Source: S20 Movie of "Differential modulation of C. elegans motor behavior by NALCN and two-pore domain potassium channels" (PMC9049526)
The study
The authors use mutants of the nematode C. elegans to ask how two-pore domain potassium channels (K2P, twk genes), which let potassium leak out of cells, and the cation channel NALCN affect body posture and crawling. They combine loss-of-function (lf) and presumptive gain-of-function (gf) mutations and score body curvature and touch-triggered locomotion.

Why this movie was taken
It is the "Backward" movie of the double mutant twk-2(gf); twk-40(lf). The gf change is TWK-2a I208N in the second transmembrane domain; the reference twk-40(lf) allele is mac425, a 5 bp deletion. In the assay, young adults on NGM agar with a thin bacterial lawn are gently touched on the head, with a worm pick used for touch, and backward body bends are counted until the animal stops or resumes forward movement. Single panel, no fluorescent marker, no labels. Frame interval, clock and scale are not given; about half of the stored frames are duplicates.

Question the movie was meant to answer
How, if at all, does an animal carrying both mutations move backward, and with what body shape?

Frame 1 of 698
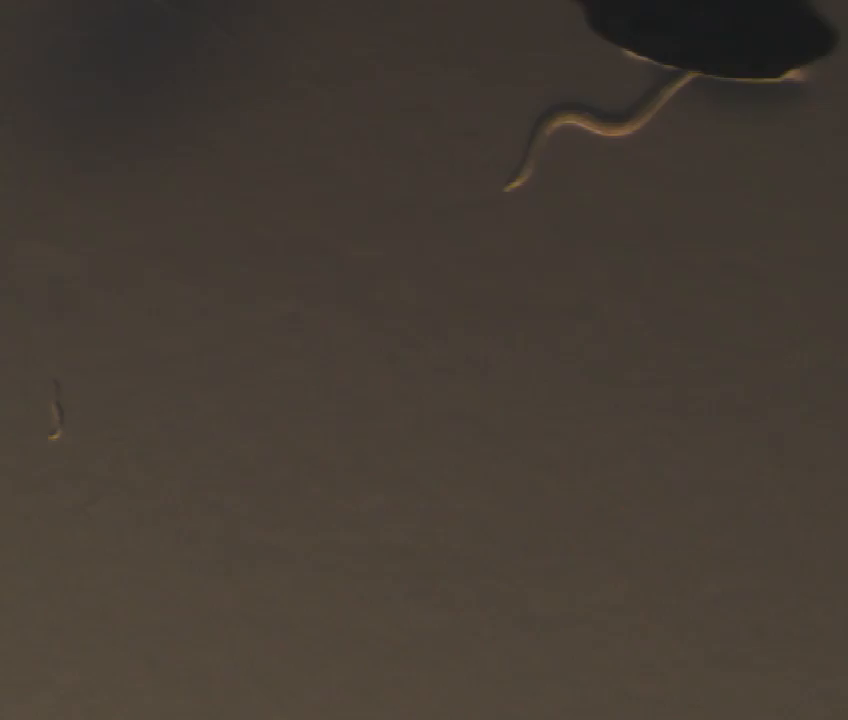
The system is one young adult *C. elegans* on agar, with the circuit that drives its crawling. Normally, head touch excites the touch receptor neurons ALM and AVM, which engage backward command interneurons such as AVA. These drive A-type motor neurons, while inhibitory D neurons relax the muscle opposite each contraction, so bends travel tail to head and push the worm backward. Leak channels set how readily these cells fire: potassium leaving through K2P channels holds them quiet, and sodium entering through NALCN depolarizes them. In related work, twk-40(lf) gives deep bends and extended reversals, whereas presumptive twk-2(gf) causes paralysis. The double mutant asks whether excess TWK-2 leak still silences movement when TWK-40 is missing.

The animal is now being approached or touched: the pick covers one end of it, presumably the head, though the hidden end cannot be identified. The exposed body holds smooth, alternating dorsal and ventral bends, so its muscles are neither limp and straight nor tightly coiled. That posture suggests some patterned muscle tone survives, but the bends are moderate rather than clearly exaggerated. A single frame cannot show whether they are propagating or merely held, so backward movement remains untested.

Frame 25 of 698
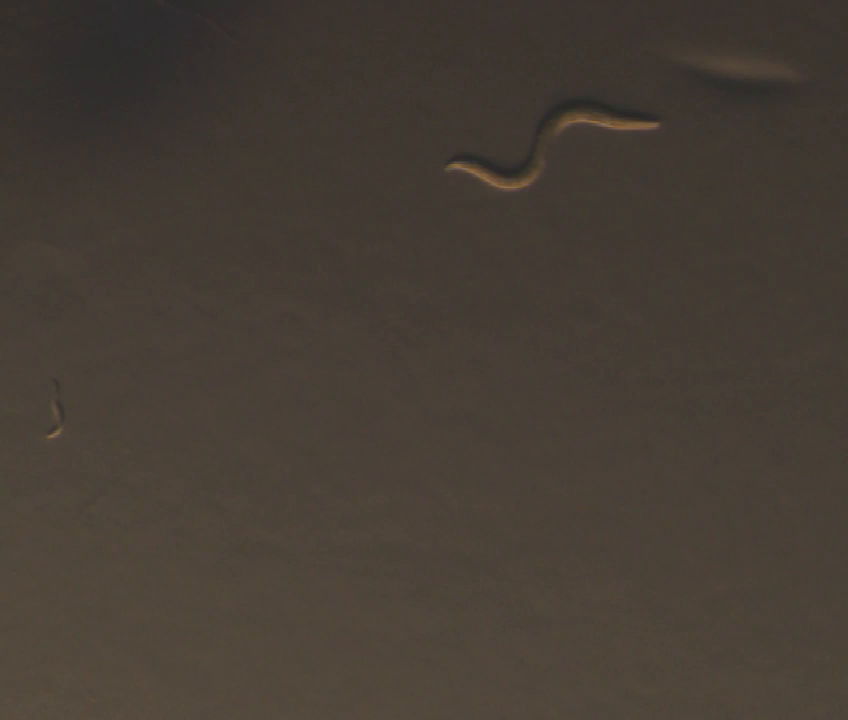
The double mutant is now crawling away from the pick, almost certainly backward, so gain-of-function TWK-2 does not silence its motor circuit when TWK-40 is missing. The thin, tapering end leads and looks like the tail; the previously covered, blunter end trails and is probably the head, though no anatomical landmark confirms it.

The leading end forms a fresh bend and the body threads through it. The bends hold nearly fixed places on the agar while the animal advances about a quarter of its length, so, relative to the body, they travel from the leading end toward the trailing one. If that is tail to head, A-type motor neurons are probably driving each segment in sequence, with the body gripping the agar and slipping little. The trailing end then swings out of the track and straightens, as a head might. The bends are full but not coiled. Touch probably triggered this reversal, though contact itself was hidden.

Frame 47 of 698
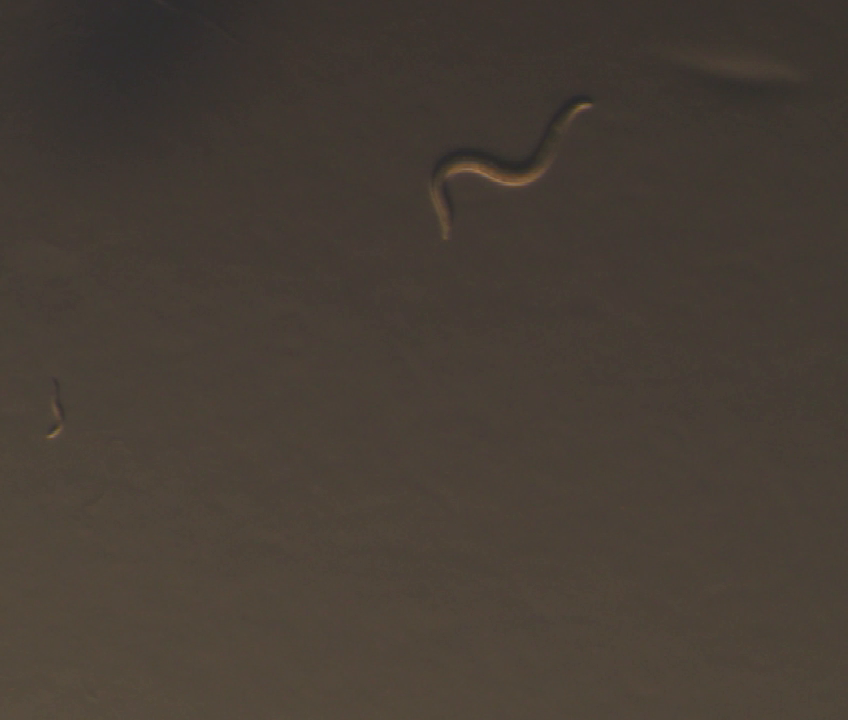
The double mutant keeps reversing and adds another bend at the tail. The leading end curls to one side, then threads through that curve into a hook, opposite in sense to the mid-body bend behind it. The mid-body bend stays almost fixed on the agar while the animal slides through it by a little under a third of its length, so contraction is being handed toward the head with little slip.

In other work, A-type motor neurons generate their own reversal rhythm, with AVA setting its strength (PMC5780044). Losing TWK-40 probably leaves this circuit depolarized enough to overcome the TWK-2 leak, though behavior alone cannot say in which cells.

The bends do not yet show the depth of twk-40(lf): a mid-body bend turns the body through only about 85 degrees, against about 125 in the wild-type reversal of the same series. The trailing end flexes, then swings back and straightens. As it does, a pale mark appears inside it about a fifth of the body length from its tip, where the terminal bulb of the pharynx meets the gut. That favors a trailing head, and so backward crawling.

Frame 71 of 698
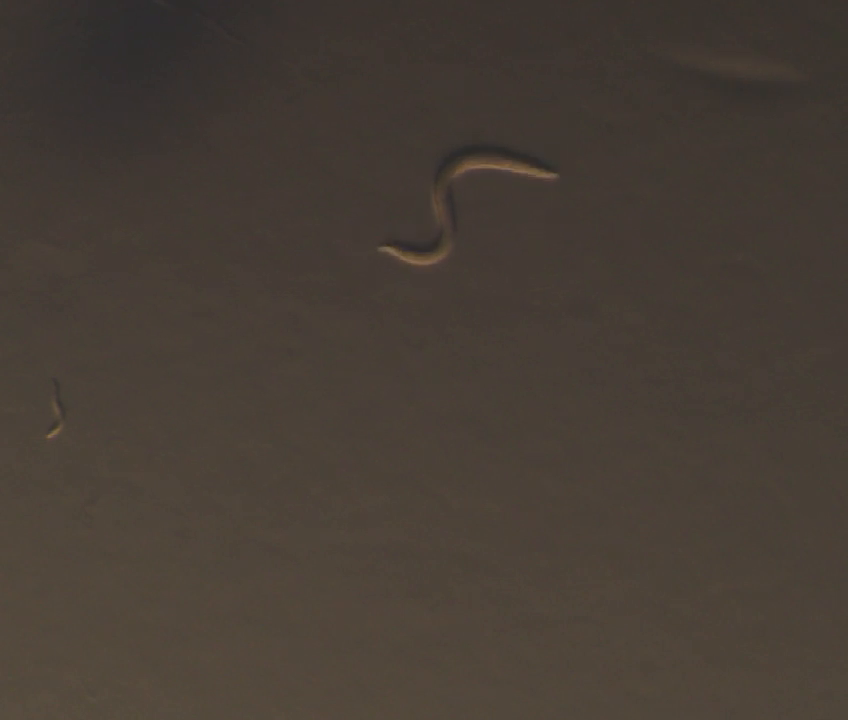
The double mutant keeps reversing and has now carried one bend all the way along its body, so coordinated propagation survives in both directions of bending. The former mid-body bend reaches the trailing end and runs out there. The hook behind the leading end has become the mid-body bend, still nearly fixed on the agar, while the leading end has curled the opposite way to form the next one. The animal advances by a little under a third of its length without an obvious pause.

The direction is now clear. As the trailing end swings round, a rounded bulb shows inside it about a fifth of the body length from the tip, with clearer tissue ahead and denser gut behind: the terminal bulb of the pharynx. The leading end has no such bulb and ends in a fine hook. The head trails, so the animal is crawling backward.

The alternation probably reflects dorsal and ventral A-type motor neurons firing in turn, with D-neuron inhibition relaxing the opposite muscle. The TWK-2 leak evidently leaves enough excitability for rhythm and sequence. The bends are angular but moderate.

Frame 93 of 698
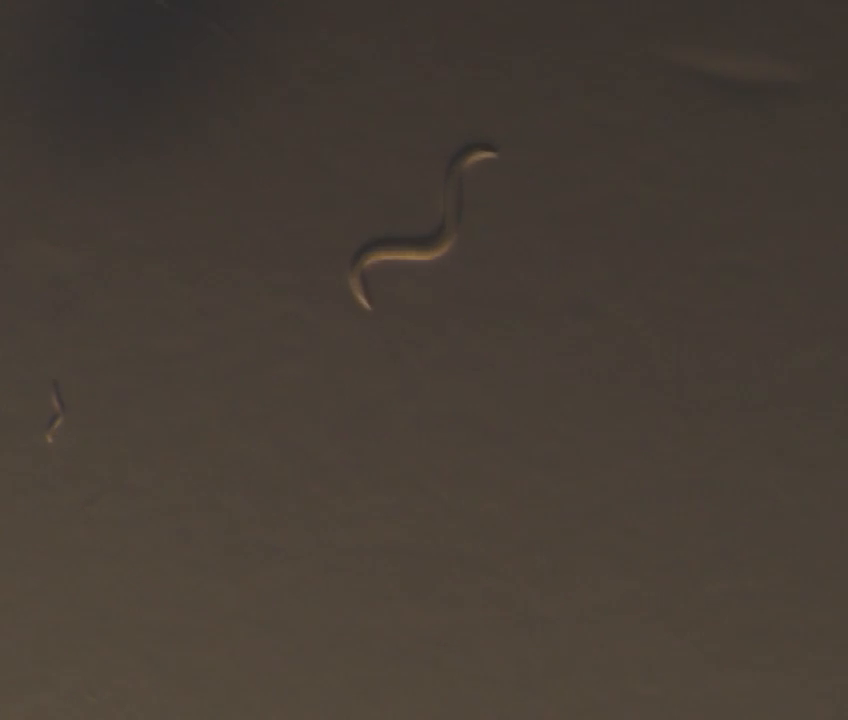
The double mutant's reversal circuit keeps cycling steadily: the body advances about a quarter of its length, and the tail turns to the opposite side to start the next bend. The tail has switched sides every 25 to 27 frames so far, so the TWK-2 leak has not visibly slowed the rhythm, although the distance covered per frame has slipped a little since the start.

The curve that lay just behind the leading end is now mid-body, and the older one is near the trailing head; both stay nearly fixed on the agar. Three alternating bends now coexist, separated by straighter stretches, so the muscles still contract and relax region by region. Each turns the body through only about 90 degrees, shallower than in the wild-type reversal of the same series, so this animal does not yet show the exaggerated bending of twk-40(lf).

The trailing head tightens its curl as the old wave arrives, then opens again. That could be the wave running out or head motor neurons acting on their own; the frames do not separate them.

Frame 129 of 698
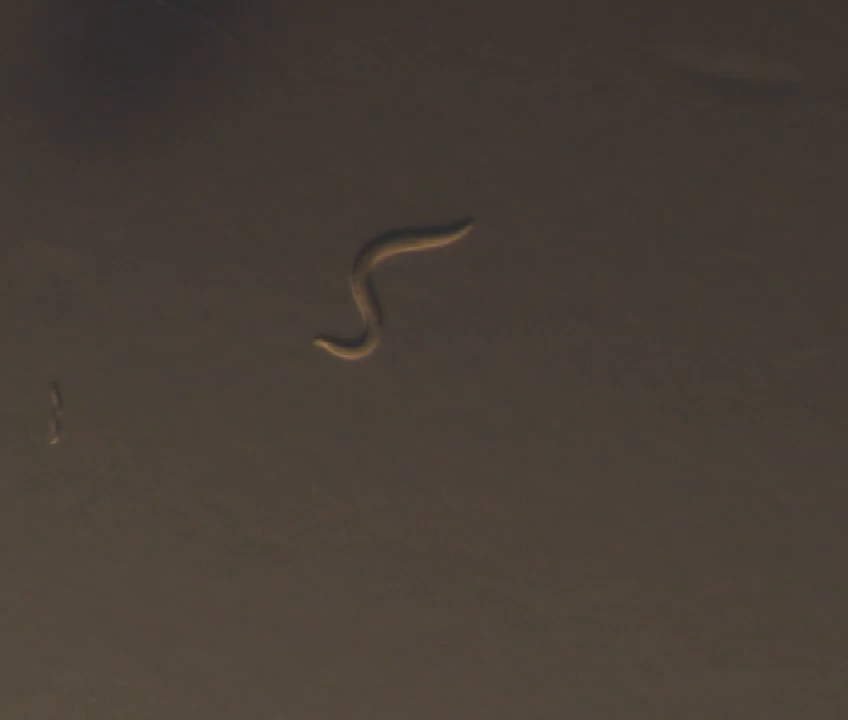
The double mutant sustains its reversal and adds one more bend on the opposite side, so dorsal and ventral drive still alternate. The leading tail first extends, then hooks sharply and deepens the turn as the body feeds through. The bend that was near the leading end is now mid-body, almost fixed on the agar, so grip and propagation remain good.

The trailing end swings through straight to the opposite side as the oldest bend runs out there, then straightens. While it is straight, the terminal bulb of the pharynx again shows inside it, about a fifth of the body length from the tip, so the end being dragged is still the head. A head-first run driven by B-type motor neurons is excluded.

The animal advances about a third of its length, but over more frames than before: travel is about a quarter slower than in the last interval, and the tail now takes about 30 frames to switch sides instead of about 26. The reversal rhythm has begun to slow, perhaps because touch-evoked AVA drive is fading or because the TWK-2 leak is starting to limit it.

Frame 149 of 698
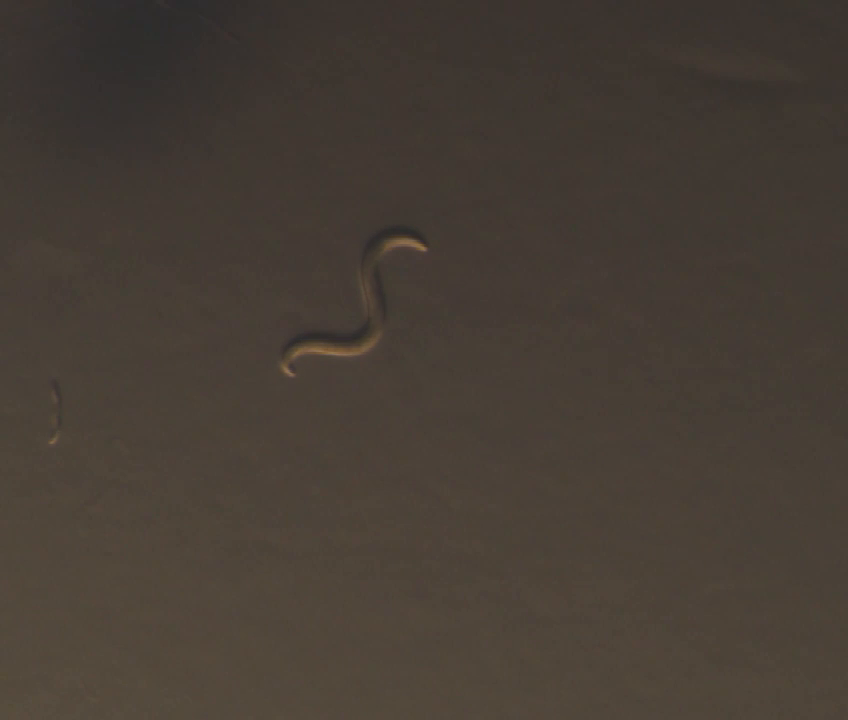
The double mutant keeps up its reversal, and the circuit starts another bend at the tail, opposite to the one before it. The leading end first extends, then its fine tip curls into a tight hook, while the bend just behind it holds its place on the agar as the body slides through. The advance is about a fifth of a body length, so this is part of a cycle.

Movement is even through the interval. It is slightly quicker than in the last one but still well below the early rate, so the slowing has neither deepened nor been undone. Excitation of the backward circuit probably sits a little lower than just after the touch, while remaining ample for a regular rhythm despite the TWK-2 leak.

The trailing head swings from one side through straight to the other and is drawn into the next curve. Because that curve is the wave arriving from the body behind it, the swing needs no separate head flick. Mid-body bends remain moderate, at about 90 degrees, with no sign of coiling.

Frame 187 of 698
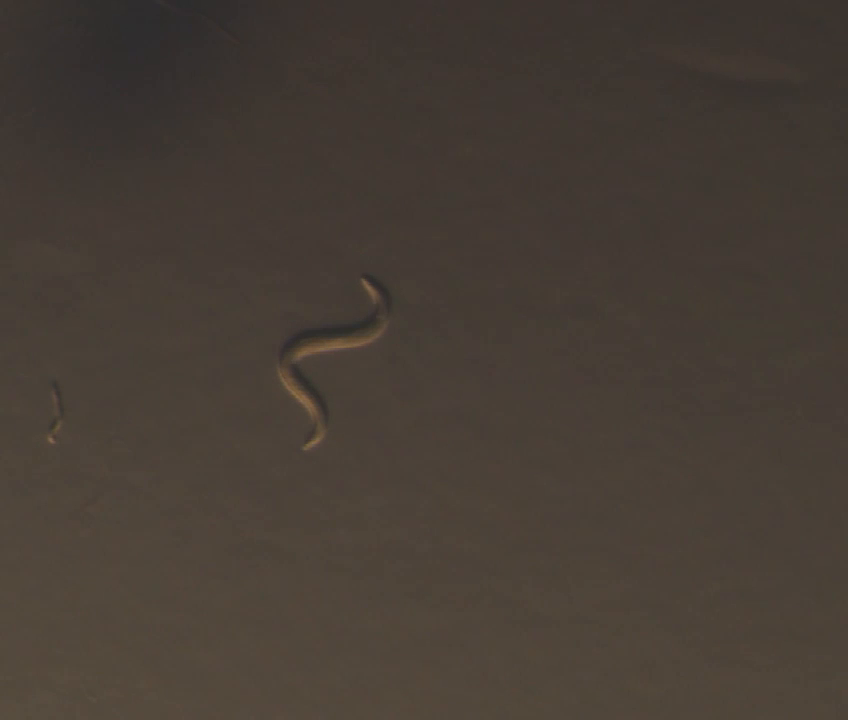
The double mutant's motor circuit completes another alternation, but its reversal is slower than at the start. The leading tail's hook becomes an established bend, nearly fixed on the agar while the body feeds through it; the end then straightens and curls to the other side. The older mid-body bend passes into the rear third, so wave propagation and traction are intact.

The animal advances about a third of its length in 38 frames, whereas early in the run it covered almost as much in 22 to 24. Each bend still carries it about a third of a body length, so it is the rhythm that has slowed, not the grip that has failed. Touch-evoked AVA drive may be fading, or the TWK-2 leak may be limiting it; either would slow the rhythm without disorganizing it.

The trailing end loses its old curve, straightens, then flexes oppositely. As it straightens, the pharyngeal bulb is again visible within it, confirming that the head still trails. Mid-body bends remain moderate, without coiling.

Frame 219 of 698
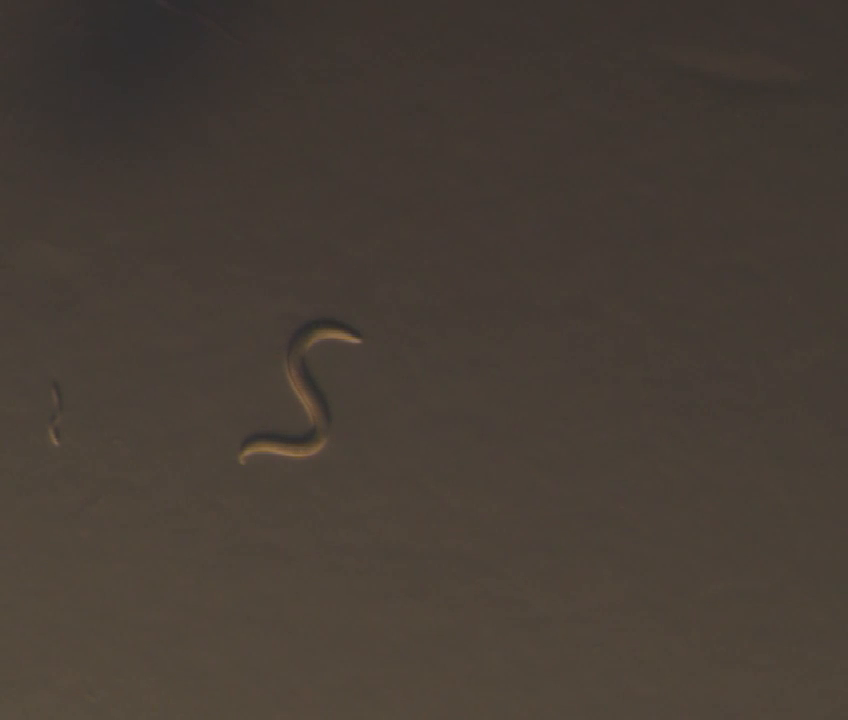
The double mutant's reversal keeps its form while its rhythm slows a little more. The animal advances about a quarter of its length in 32 frames, in even steps, only slightly slower than in the last interval, but successive bends are now about 40 frames apart rather than just over 30. A slow fall in backward drive therefore fits better than a fixed lower level. Missing TWK-40 probably still keeps the circuit depolarized enough to run against the TWK-2 leak, though one movie cannot separate this from ordinary variation.

The bends deepen at the same time: a mid-body bend now turns the body through about 110 degrees, against about 90 before. Contraction of each muscle region is therefore not weakening as the rhythm slows, and longer activation per bend may explain the extra depth.

The bend that was just forming at the tail becomes the mid-body bend, almost fixed on the agar while the body threads through it. The oldest curl runs out at the trailing head, which straightens and then follows the next, opposite bend. The fine leading tip hooks over late, starting a new alternation.

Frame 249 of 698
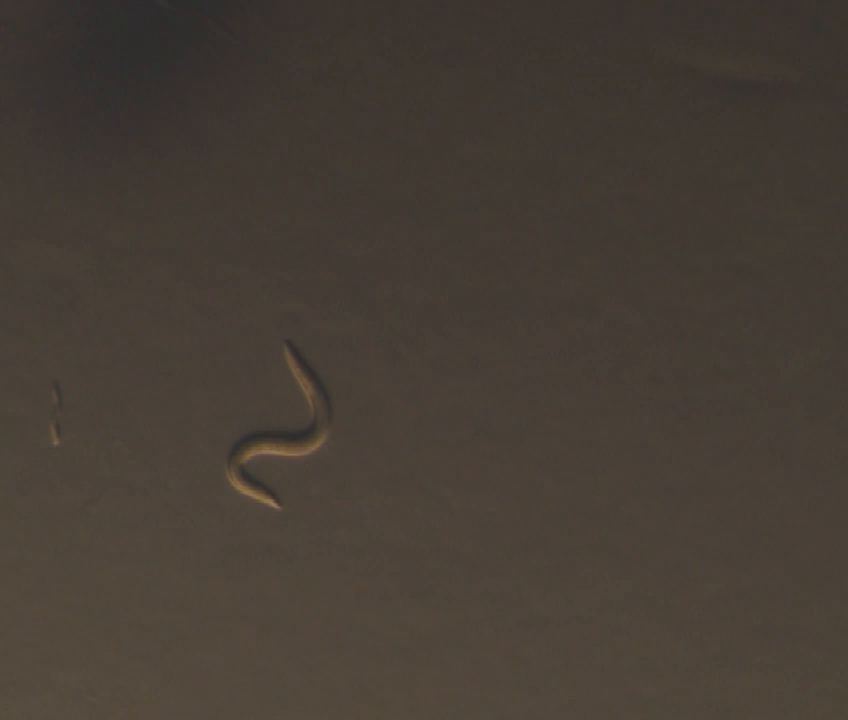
The double mutant's circuit produces one more half-cycle at much the same pace, advancing just over a quarter of a body length in 30 frames, with bends still about 40 frames apart. The hook that had just begun at the fine tail tip deepens into a U-like bend, and the end then straightens beyond it. The bend thus starts at the tail, where the most posterior A-type motor neurons act. In other work the last of these, DA9, is the most active and a candidate leading oscillator, although waves can start further forward when posterior neurons are removed (PMC5780044), so its role here is a guess.

The mid-body bend stays nearly fixed on the agar and passes toward the head as the body threads through it. The oldest curve runs out at the trailing head, which largely retraces the body's path and straightens with little independent swing. In wild type, gentle head touch elicits backing together with suppression of exploratory head movements, coordinated by tyramine (PMC3614513). The quiet head here suggests that this part of the escape response is also intact.

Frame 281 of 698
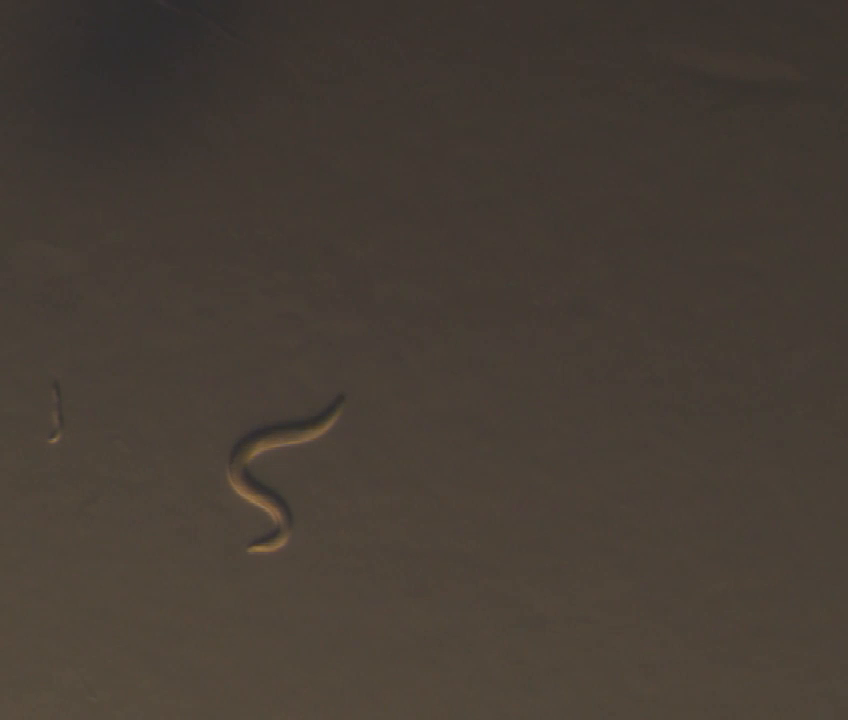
The double mutant's motor circuit produces one more alternating bend, again slightly more slowly: it advances a little over a fifth of its length in 32 frames. The leading tail, which had just straightened, turns steadily to the opposite side and ends in a sharp hook. The U-shaped bend behind it becomes the mid-body bend, holding its place on the agar as the body feeds through. Posterior A-type neurons are probably still restarting the wave on alternate sides, despite the TWK-2 leak.

The bends are now about as deep as in the wild-type reversal of the same series, a mid-body bend turning the body through about 125 degrees. Bending therefore grows while travel slows.

The trailing head first follows the old curve, then swings outward fairly quickly and leaves a shallow remnant of that bend rather than a new opposite one. The muscles there have probably just relaxed as the wave ran out. The tip slips slightly off the track, so the head is less tightly held to the body's path here than in the previous half-cycle.

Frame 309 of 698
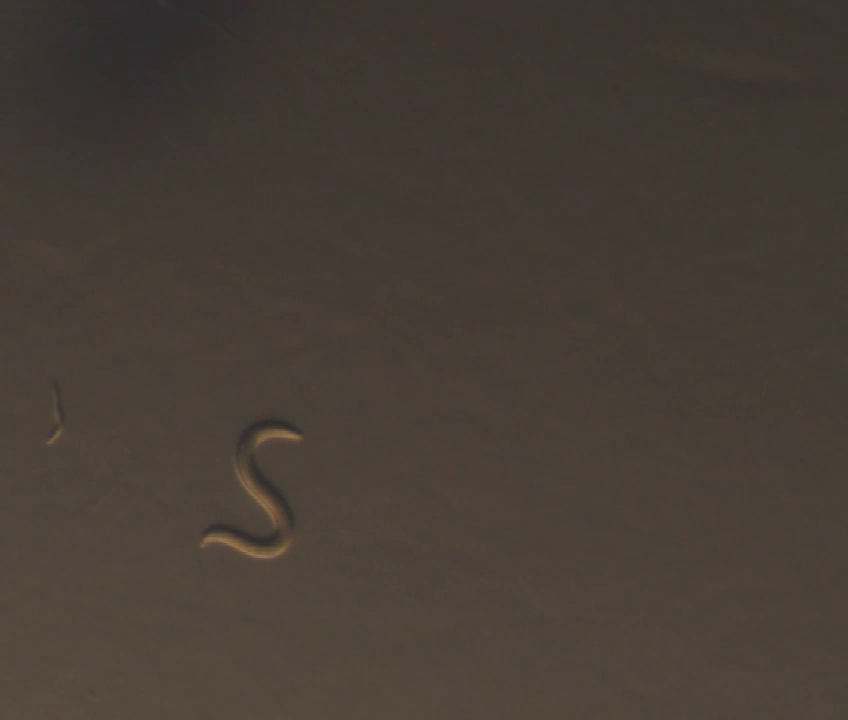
The double mutant's motor circuit passes another alternating wave from tail to head, advancing about a fifth of its length in 28 frames. Travel is close to that of the last interval, but successive bends are now about 50 frames apart, twice the early spacing, so backward drive is still ebbing slowly rather than settled. Each bend still moves the animal by about a third of its length, so the TWK-2 leak, if it acts here, limits the rhythm more than the wave. The hook at the tail deepens into a broad U-shaped bend as the body feeds through it; the end then extends, and only late does its tip turn the other way, starting the next half-cycle.

The former mid-body bend shifts into the head-side half. The trailing head, which kept a shallow remnant of the oldest curve, loses it quickly, straightens and flexes in the sense of this arriving bend. Muscle there has probably relaxed on one side and been recruited on the other. This bend rides slightly outside the old track, so traction is good but not perfect near the head. The body stays deeply curved without coiling.

